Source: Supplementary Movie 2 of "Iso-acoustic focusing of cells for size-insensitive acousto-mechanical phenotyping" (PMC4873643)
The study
The authors develop a microfluidic method that uses ultrasound to probe the effective acoustic impedance (set by density and compressibility) of single suspended cells. Iodixanol, a density-gradient compound, is added to the medium to raise its acoustic impedance.

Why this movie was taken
It is one of three stop-flow recordings in media of uniform iodixanol concentration (10, 20 or 25%); this one is 20%. Murine BA-F3 pro-B cells were injected into a straight channel 375 µm wide and 150 µm deep, the flow was stopped, and the sound was switched on (actuator 3.5 V peak-to-peak, about 2 MHz). The sound forms a half-wavelength standing wave across the channel width, with its pressure node along the centre line. Single panel, greyscale; bright spots on black are cells. The label used in this test is not stated. 30 frames at 3 frames per second, starting immediately after sound onset, about 10 s in all. No scale bar or clock; the channel walls are not marked.

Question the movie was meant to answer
How, if at all, do cells in this medium move across the channel once the sound is on?

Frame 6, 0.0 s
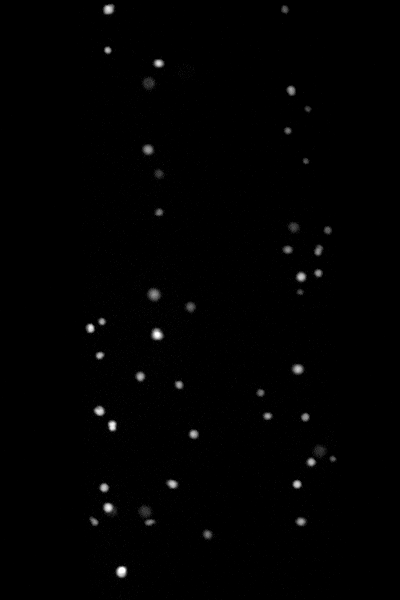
BA-F3 pro-B cells are round, non-adherent lymphoid precursors, and here they act as passive bodies suspended in a 20% iodixanol medium. Each cell's water, protein, nucleic acids and membranes together set its density and compressibility, and the mismatch with the medium determines how sound pushes it. In ordinary saline, mammalian cells are generally denser and stiffer than the fluid and move to the pressure node, here the centre line. Iodixanol, largely excluded by intact membranes, raises the impedance of the medium without a large osmotic load, so it should weaken that push, cancel it, or reverse it. When the push is weak, drag from acoustic streaming matters too: in such channels it runs toward the side walls along floor and ceiling and recirculates through the bulk [PMC7048738].

The cells have already been responding for about a second, after lying still across the channel. In that second the middle emptied: cells within about 75 µm of the centre line fell from 17 to 5, and those within about 40 µm of a wall rose from 5 to 15. The side-heavy pattern is therefore a response, not a trace of injection. Most cells went outward, at up to about 110 µm/s; a few went inward. Before that, 31 cells lay still along the channel and 28 of them then went outward, while six of nine cells carried along by slow residual flow went inward. Residual flow is slowest near floor and ceiling, so depth probably sets direction, as streaming would. Sharp and blurred cells also show different depths, so apparent size is an unreliable guide to volume. A few two-lobed bodies could be touching cells or late divisions.

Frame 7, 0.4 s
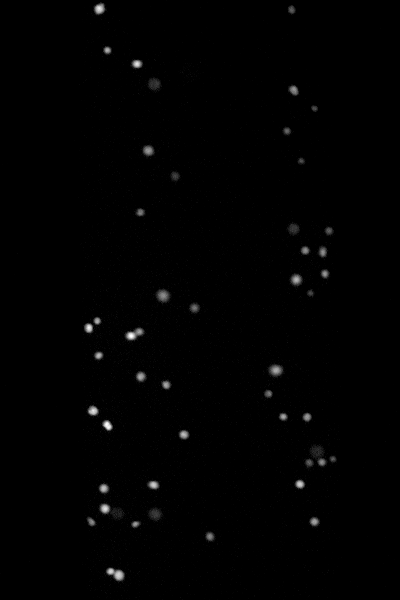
The cells respond in both directions at once, and depth is enough to explain it. Of 46 cells followed, 29 still head for the nearer wall, on both sides of the channel, nine move toward the node and eight move less than about 2 µm. Outward travel fits lower impedance than the medium, but it also fits streaming near floor and ceiling; inward travel fits higher impedance, or return flow at mid-height. Opposite directions alone therefore do not show that 20% iodixanol lies within the population's spread of impedances.

Motion is mainly crosswise, so residual flow cannot drive it, but that flow marks depth: mid-channel cells moving inward drift along the channel about three times faster than those moving outward, as expected nearer mid-height. A sharp cell on the right, which began near the wall, makes one of the longest shifts, about 32 µm inward, and dims as it goes, probably because its depth changes.

The bright body left of centre resolves into two cells that travelled outward at different rates. They were two overlapping cells, since division is far too slow. A two-lobed pair elsewhere turns but stays together.

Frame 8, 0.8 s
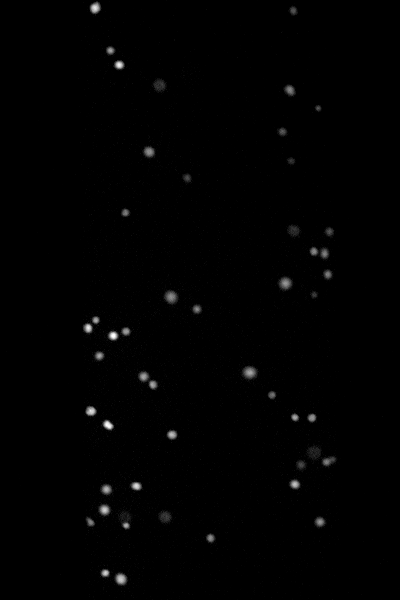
The BA-F3 cells begin to turn back. Outward movers fall to 22 and inward movers rise to 14, and about half of the inward movers had themselves gone outward since the sound began. A fixed impedance mismatch would not send a cell outward and then back from mid-channel, whereas a streaming roll would, carrying it out along floor or ceiling and returning it nearer mid-height.

Left of the node, two neighbours almost close the gap between them: the outer one, which went outward before, now creeps inward while the inner one goes outward much faster. Another cell, roughly midway between node and wall, hardly moves crosswise. It may be near-matched, but a cell near the still centre of a roll would look the same. A stationary cell on the centre line says nothing, because neither push acts across the channel there.

The sharp cell on the right again makes the longest shift, about 38 µm, still dimmer and broader than when it started; its apparent size is therefore partly focus and not evidence of volume.

The pair that separated moves further apart as the brighter cell outruns its partner, supporting overlap over division. The two-lobed pair stays joined.

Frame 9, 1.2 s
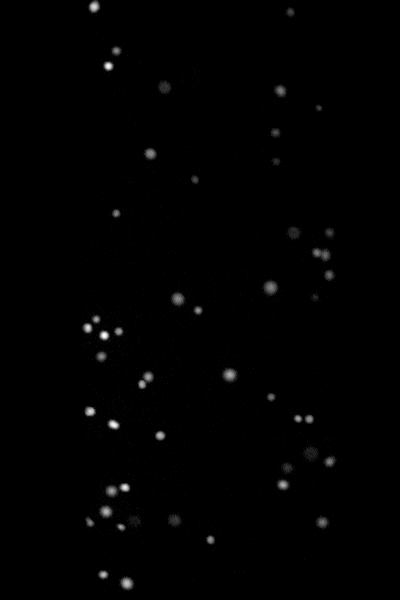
The BA-F3 cells now mostly travel inward, 21 against 13 outward, and this is largely a reversal: 13 of 20 inward movers followed from before the sound had first gone outward, and five switch direction in this step. They turn while still well short of the wall as well as beside it, which fits cells being carried round streaming rolls better than cells of two fixed impedances.

Cells pass one another on the way. Left of the node, the two neighbours that were closing have swapped order: one continues inward slowly, while the other slips past it outward more than twice as fast. Another pair nearer the left wall also swaps. Layers at different depths of a roll run in opposite directions, so close neighbours in this view can separate without differing in impedance, although a difference is not excluded.

Cells that stopped close to the walls barely move. The longest inward shift, about 29 µm, again belongs to the sharp right-hand cell, but a dim cell higher on the same side and another large one follow closely, so neither brightness nor apparent size sets speed. The slow cell midway across still barely moves.

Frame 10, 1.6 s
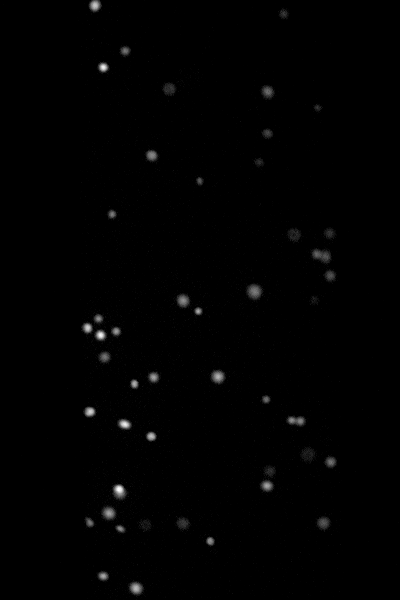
The population is now shifting mainly toward the node, with inward movers outnumbering outward ones roughly three to one, because cells that had been swept outward have turned round. Fifteen of 23 inward movers followed from the start went outward first. Many fade and broaden as they return, which suggests that they are leaving the focused layer for another depth, as in a streaming roll. On the right no cell still makes a clear outward run. On the left a few do, including two just above and below a bright elongated body that itself moves inward; this is the two-lobed pair seen turning earlier, still joined and also reversed.

Lower left, an inward and an outward cell meet and overlap. They are probably passing at different depths, not fusing or adhering. On the right, an outer cell moving inward overlaps with an inner neighbour that has just turned back; short-range acoustic attraction could contribute, but unequal timing suffices.

The sharp right-hand cell no longer leads, as a dim cell and two larger ones now outpace it. Another dim, blurred cell at intermediate position barely moves crosswise yet drifts along the channel, so it is probably away from floor and ceiling.

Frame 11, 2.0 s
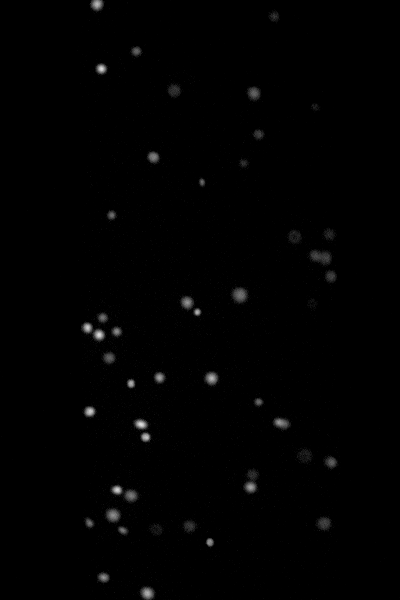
The returning BA-F3 cells now drive most of the motion: 27 move inward and only four outward, and two-thirds of the inward movers had first gone outward. On the right all clear movers go inward, and on the left only a few cells still creep outward. Inward travel therefore does not identify a denser or stiffer class of cell; it is mostly the second leg of one path.

The lower-left pair that overlapped has come apart: the brighter, smaller cell edges toward the wall while its larger, dimmer partner runs inward. This supports passing, not adhesion.

On the right, a dim, blurred cell and a sharp, brighter neighbour travel inward equally fast. They probably lie at different depths, but streaming need not give them different speeds, because it is expected to be similar at matching distances above and below mid-height. The right-hand catching pair now overlaps in one elongated outline, perhaps touching, but fusion cannot be inferred.

The joined pair on the left is among the fastest, while a small round neighbour, still on its outward leg, opposes it. A cell arriving beside the node moves more slowly, as expected where both the force and the streaming fade.

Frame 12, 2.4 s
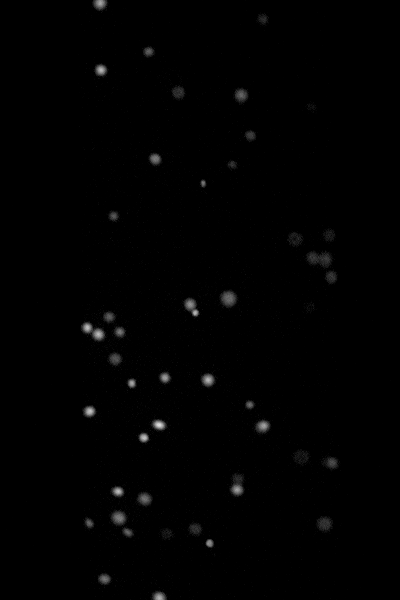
The BA-F3 cells on their return leg are closing on the node, where crosswise push fades. A bright cell just beside the centre line advances only slightly, while mid-channel cells still run inward fast. Only a couple of outward movers remain, both on the left. One small round cell, nearly at the end of its outward leg, has now been passed by the joined pair heading inward. The other, nearer the node, creeps outward as a larger neighbour comes the other way until their outlines meet. This small cell had itself come inward, blurred at first and sharpening on the way, and turned only after reaching the node region. It is therefore not a low-impedance cell starting late; it has probably been carried up or down to the focused face and is now entering the outward flow there.

The longest shifts belong to the joined pair and the right-hand catching pair, about 26 µm each. The catching pair's outline has become rounder: the cells may be overlapping more at different depths, or turning together as a doublet. The dim and sharp neighbours still travel inward together. A blurred cell farther right hardly moves crosswise but drifts along the channel, so it may be near the still centre of a roll or near-matched.

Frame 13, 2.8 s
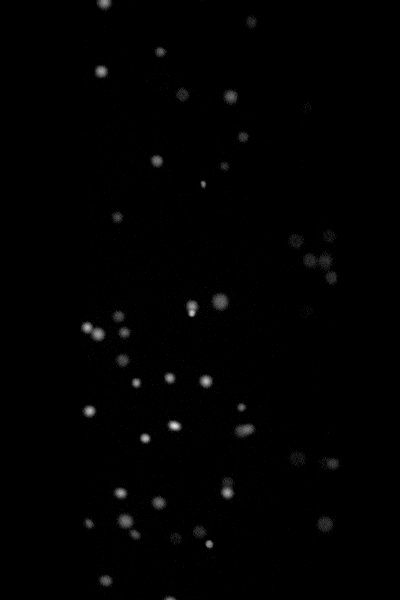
The inward-moving BA-F3 cells keep converging from both sides, most of them on the return leg of a path that began outward. The one clear outward mover left is the small bright cell left of the node. It has drawn level with its larger neighbour, which creeps inward, and just slipped past it. The small cell is sharper than its neighbour, so they probably lie in different layers of the streaming, which would carry them opposite ways without any difference in impedance.

The right-hand catching pair makes the longest shift. Its rounded outline has lengthened again across the channel, with a broad, dim leading end. Probably the faster cell is overtaking at another depth, although a turning doublet would look similar.

The small round cell passed by the joined pair now edges slightly inward: it too has turned back, the last of the large early outward wave on the left to do so.

Several cells close to the left wall move inward slowly, having turned a little short of it. Others that came right up to the wall stay put, either because low impedance holds them there or because crosswise flow vanishes at the wall. The dim and sharp neighbours still travel together, as before.

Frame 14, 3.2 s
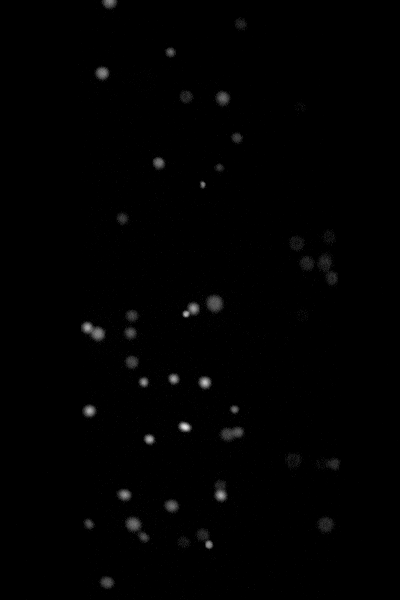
The small bright cell left of the node pulls clear of its larger neighbour, heading outward faster than before, while that neighbour edges inward. Outward streaming along a face grows from zero at the node toward mid-channel, so a cell leaving the node should speed up. Low impedance would give the same profile, but this cell had travelled inward before, which favours streaming. Two cells that met have again separated without sticking.

Returning cells show the mirror image. On the left, a dim cell runs inward fast and draws level with a neighbour that was ahead of it, while the large cells arriving from the right slow near the node. Many returning cells are now much dimmer and broader than when the sound began, while the small outward cell has become sharper and brighter. Bleaching would not brighten a cell, so the cells are changing depth.

The catching pair moves far inward, with its broad, dim leading cell drawing ahead. This favours overtaking over a rigid turning doublet, though their outlines still touch. The small round cell once passed by the joined pair keeps moving inward now that the pair is well ahead, so a wake does not explain its turn. Several cells near both walls remain still.

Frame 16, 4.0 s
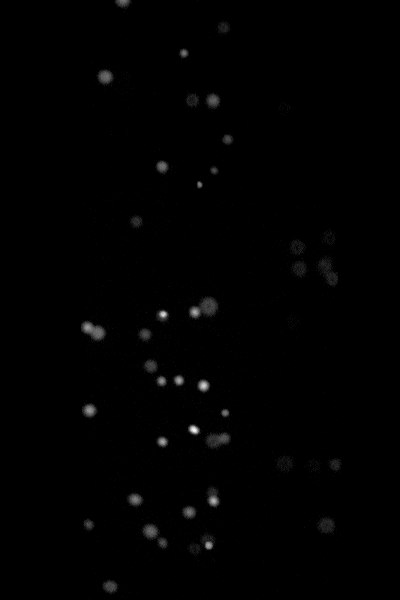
Two BA-F3 cells on opposite legs now cross on the left. The small bright cell accelerates outward while the dim cell, running inward, meets it, and they end almost superimposed, like one cell with a bright core. That is an overlap, not engulfment or fusion. Their depths probably differ: many inward cells also drift along the channel, whereas this bright cell hardly does, as if in slow fluid near the floor or ceiling. Streaming there would run outward, and the dim cell's blur and inward run fit the return flow, so a difference in impedance is not needed.

Elsewhere, returning cells keep gathering toward the node, with about a third of those visible now within 30 µm of it. Cells far from it on the left run fastest, while a large blurred cell from the right slows and meets a nearly stopped neighbour beside the centre line. In the catching pair, the leading cell slows and the gap stops widening, but it is now clearly more blurred than its follower, so the two are probably at different depths and not a doublet. Cells resting at both walls stay settled but keep fading, so they too are probably shifting in depth; low impedance or the lack of crosswise flow there could hold them.

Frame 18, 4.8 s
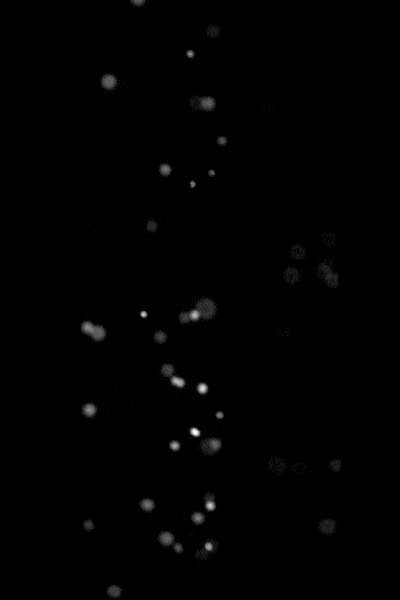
The two BA-F3 cells that had overlapped on the left separate in opposite directions, which confirms passing and not fusion. The small bright one goes on outward, while the dim one makes the longest inward run and reaches the cluster beside the node. The bright cell still hardly drifts along the channel, so streaming near the floor or ceiling probably carries it.

Returning cells are now collecting at the node. Two arriving from opposite sides overlap, and in the right-hand catching pair the trailing cell closes on its blurred leader, as expected if the leader slows first where crosswise push fades. The joined pair has almost stopped.

Of two similar-looking blurred cells on the right, one moves inward and the other barely moves crosswise although it drifts along the channel. Different impedance could separate them, but so could slightly different depths. Near the node, a tiny two-lobed body moves outward and speeds up. It had earlier come inward from the left while sharpening, so it appears to be starting a second leg along a face, as the small bright cell did. Several wall cells remain settled.

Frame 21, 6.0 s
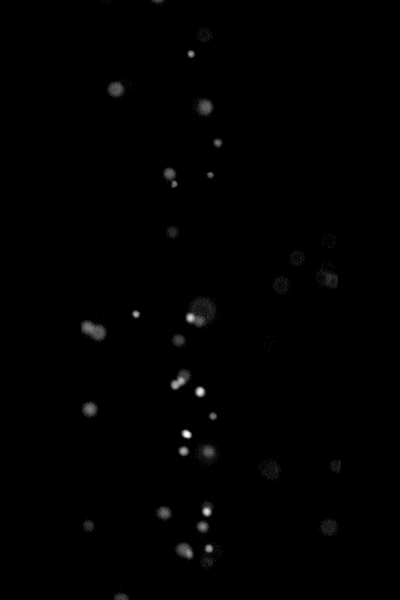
The BA-F3 cells keep gathering around the node even as a second outward movement starts there. On the left, dim cells at mid-channel still run inward fast, while those beside the centre line barely move crosswise. Larger cells gain on smaller ones ahead, and arrivals at the node stack into outlines with a bright core, probably at different depths and not fused.

Outward motion grows in several sharp bodies. The tiny two-lobed one speeds up, covering about 30 µm in the interval, and comes alongside an inward-moving cell. The joined pair, a bright oval body near the node, also turns outward and accelerates as its round neighbour slows on the way in. Both had earlier arrived from the left, so their direction has changed while their impedance presumably has not.

The small bright cell that was moving outward has slowed and stopped around mid-channel, where the force on a mismatched cell should be near its maximum. Low impedance alone does not explain that stop, whereas a cell circling near the middle of a streaming roll would turn at about this place. These outward bodies also hardly drift along the channel, suggesting slow fluid near floor or ceiling. Settled wall cells stay put.

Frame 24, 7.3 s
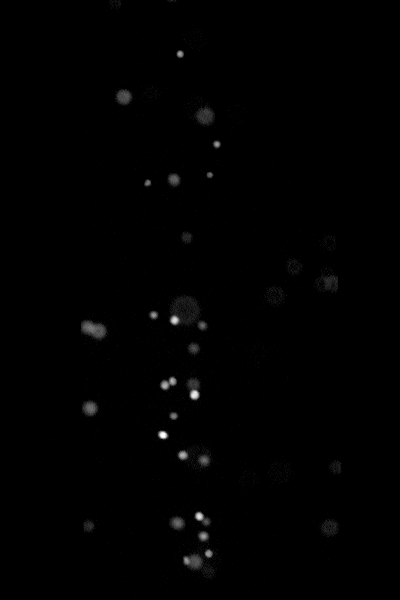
A second wave of outward motion is leaving the node, and streaming is the likeliest driver. Small, sharp bodies speed away along the left half; a tiny one near the centre line makes the longest run, its steps roughly tripling each time. Both low impedance and streaming give zero push at the node and a growing push away from it. But many of these bodies had come inward earlier, and those well clear of the node, including a large, blurred one, drift along the channel less than inward-moving dim cells do. That split suggests outward flow in slow fluid near floor and ceiling, with inward motion nearer mid-depth.

The small bright cell that stopped at mid-channel now reverses and accelerates inward. Fixed contrast cannot change sign there, so it has probably been carried round a streaming roll; a change in the cell itself is less likely. It has now gone inward, outward and inward again.

Several wall cells remain settled. Low impedance could hold them there, but so could the lack of crosswise flow beside a wall.

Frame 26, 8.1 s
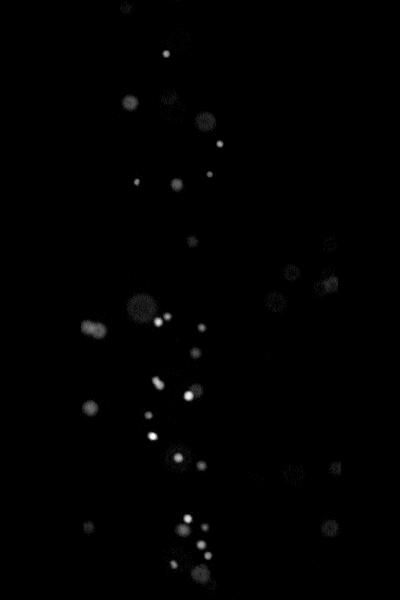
Streaming now seems to sort the BA-F3 cells near the node by depth. Small, sharp cells and very large, faint blurred ones both move outward, the sharp ones with almost no drift along the channel, while those of intermediate blur drift and stay near the node or creep inward. The sharp ones probably lie near one of the two faces, the faintest near the opposite face, and the rest at mid-depth. That fits rolls running outward along both faces and inward between them.

The longest run belongs to a huge, faint body left of the node; it is the large cell that arrived from the upper right, blurred steadily at the node and crossed the centre line. Another faint body heads outward on the right. The reversed small cell keeps going inward, passing a bright outward cell, but it drifts little more than that cell, so its return at mid-depth is unproven. In a nearby pair, the inner cell accelerates past the outer one; a turning doublet is less likely. Some outward cells already slow left of the node.

Wall cells remain settled, which low impedance or still fluid beside the wall could explain.

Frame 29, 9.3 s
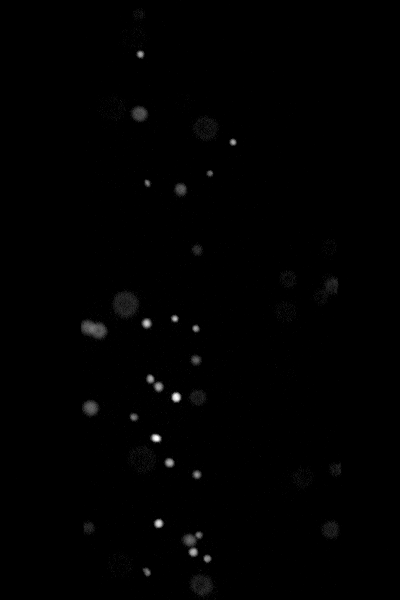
Streaming rolls remain the likeliest driver of the BA-F3 cells' late motion, because the cells change depth as they travel. Some cells at the node grow fainter and more blurred while barely shifting crosswise, as if carried toward a face. The huge faint body left of the node runs outward while becoming smaller and brighter, as if returning toward focus. Other very faint bodies and several sharp ones make the longest outward runs.

The joined pair edges outward, then turns inward, and a tiny two-lobed body farther from the node pauses before doing the same. Fixed contrast cannot reverse either cell there. Both stay sharp, so they have not gone far in depth, but both turn roughly midway between node and wall, where the middle of a roll should lie, so small loops around it would fit. The previously reversed cell stalls short of the node.

Settled wall cells still fit low impedance, but they also fit trapping in still fluid. Nothing in the repeated reversals requires the cells to differ in impedance; if differences exist, they are too small to stop the streaming from carrying most cells.

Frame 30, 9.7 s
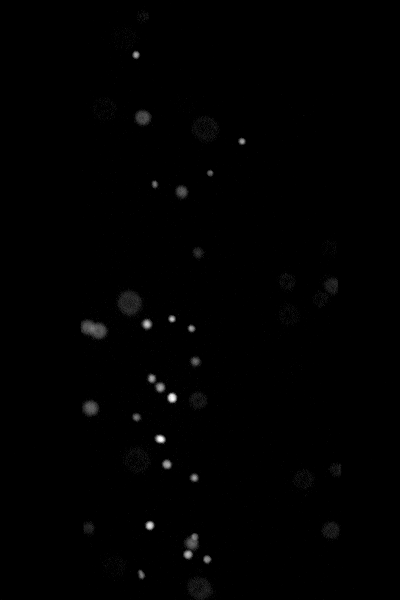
The BA-F3 cells end the recording still circulating, without settling into a single line. This is expected if many are nearly matched to 20% iodixanol: acoustic force shrinks with impedance mismatch, whereas streaming drag does not. Sharp cells make long outward runs on both sides of the node, which excludes a one-way cross-flow, and several faint bodies also run outward. Only about a quarter to a third of the cells lie within 30 µm of the centre line, and most of the rest are spread between node and wall.

The joined pair continues inward, and a tiny two-lobed body speeds up inward. The large blurred body that was returning toward focus now moves inward while getting slightly smaller and brighter, as if turning through a roll. Near the node, a small outward cell overlaps a larger, blurrier inward one, again probably at another depth.

Wall cells stay put, compatible with low impedance but not proof of it.

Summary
BA-F3 cells feel two pushes: acoustic radiation force, set by their volume and their impedance mismatch with the medium, and drag from acoustic streaming. The cells lie still across the channel until about a second before the 0 s mark; then most are swept outward, so by 0 s the middle has emptied. From 0.4 to 1.6 s most outward movers turn back, and inward travel dominates from 1.2 to 4.8 s: about three-quarters of the inward movers at 2.8 s had first gone outward. By 6.0 s many have collected around the node. They do not stay: from 6.0 to 9.7 s cells move outward again and several reverse.

Circulating streaming rolls, outward near floor and ceiling and inward between, explain most of this from the start. Cells that lay still along the channel before the sound went outward (28 of 31), while those drifting with residual flow, probably nearer mid-height, mostly went inward (6 of 9). All 23 cells followed through an outward run and back faded on the way, typically to half their brightness, whereas others brightened on reaching the node, so depth and not bleaching changed. One small cell went inward, outward and inward again.

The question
Cells in 20% iodixanol neither focus at the node nor all migrate to the walls; they circulate. Companion recordings show the contrast: in 10% iodixanol, 27 of 28 countable bodies end within 30 µm of the centre, and in 25%, 34 of 36 end at the walls, both at lower drive voltage. In 20%, 12 of 42 are near the centre, 7 at the walls and 23 between. The population's effective impedance therefore lies between those of the 10% and 25% media, near enough to 20% for streaming to win. Other work finds that low-contrast cells in uniform media are susceptible to streaming [PMC7615610]. A published crossover formula [PMC7048738] suggests contrast factors of a few thousandths for cells about 11 µm wide, a rough estimate. A spread of impedance is not shown, because depth alone gives opposite directions; flow tracers would be needed.

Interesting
First, cells that come to rest about 10 µm from a wall, including an adjacent left-hand pair, stay through 9.7 s, while several that turn some 15–30 µm out leave. The retained cells fade strongly, so they probably shift in depth along the wall; lower impedance, adhesion or still fluid could hold them. Confidence is low. Three-dimensional tracking with matched beads, then recovery for DNA-content and viability staining, would test this.

Second, many cells appear to swell severalfold. One that arrives from the upper right, sharp at first, becomes a huge faint disc before running outward; another on the right, among the fastest early, only blurs slightly. Defocus is far likelier than osmotic swelling or damage, since other cells sharpen again; confidence is high. Confocal volume measurements in 20% iodixanol would check it.

Third, most meeting cells separate, showing little stickiness, whereas one two-lobed pair on the left turns, travels in, out and in again, and remains a single elongated body to 9.7 s. It could be late-cytokinesis daughters or an adherent doublet. Confidence is low. DNA and midbody labelling with acoustic tracking would distinguish them.

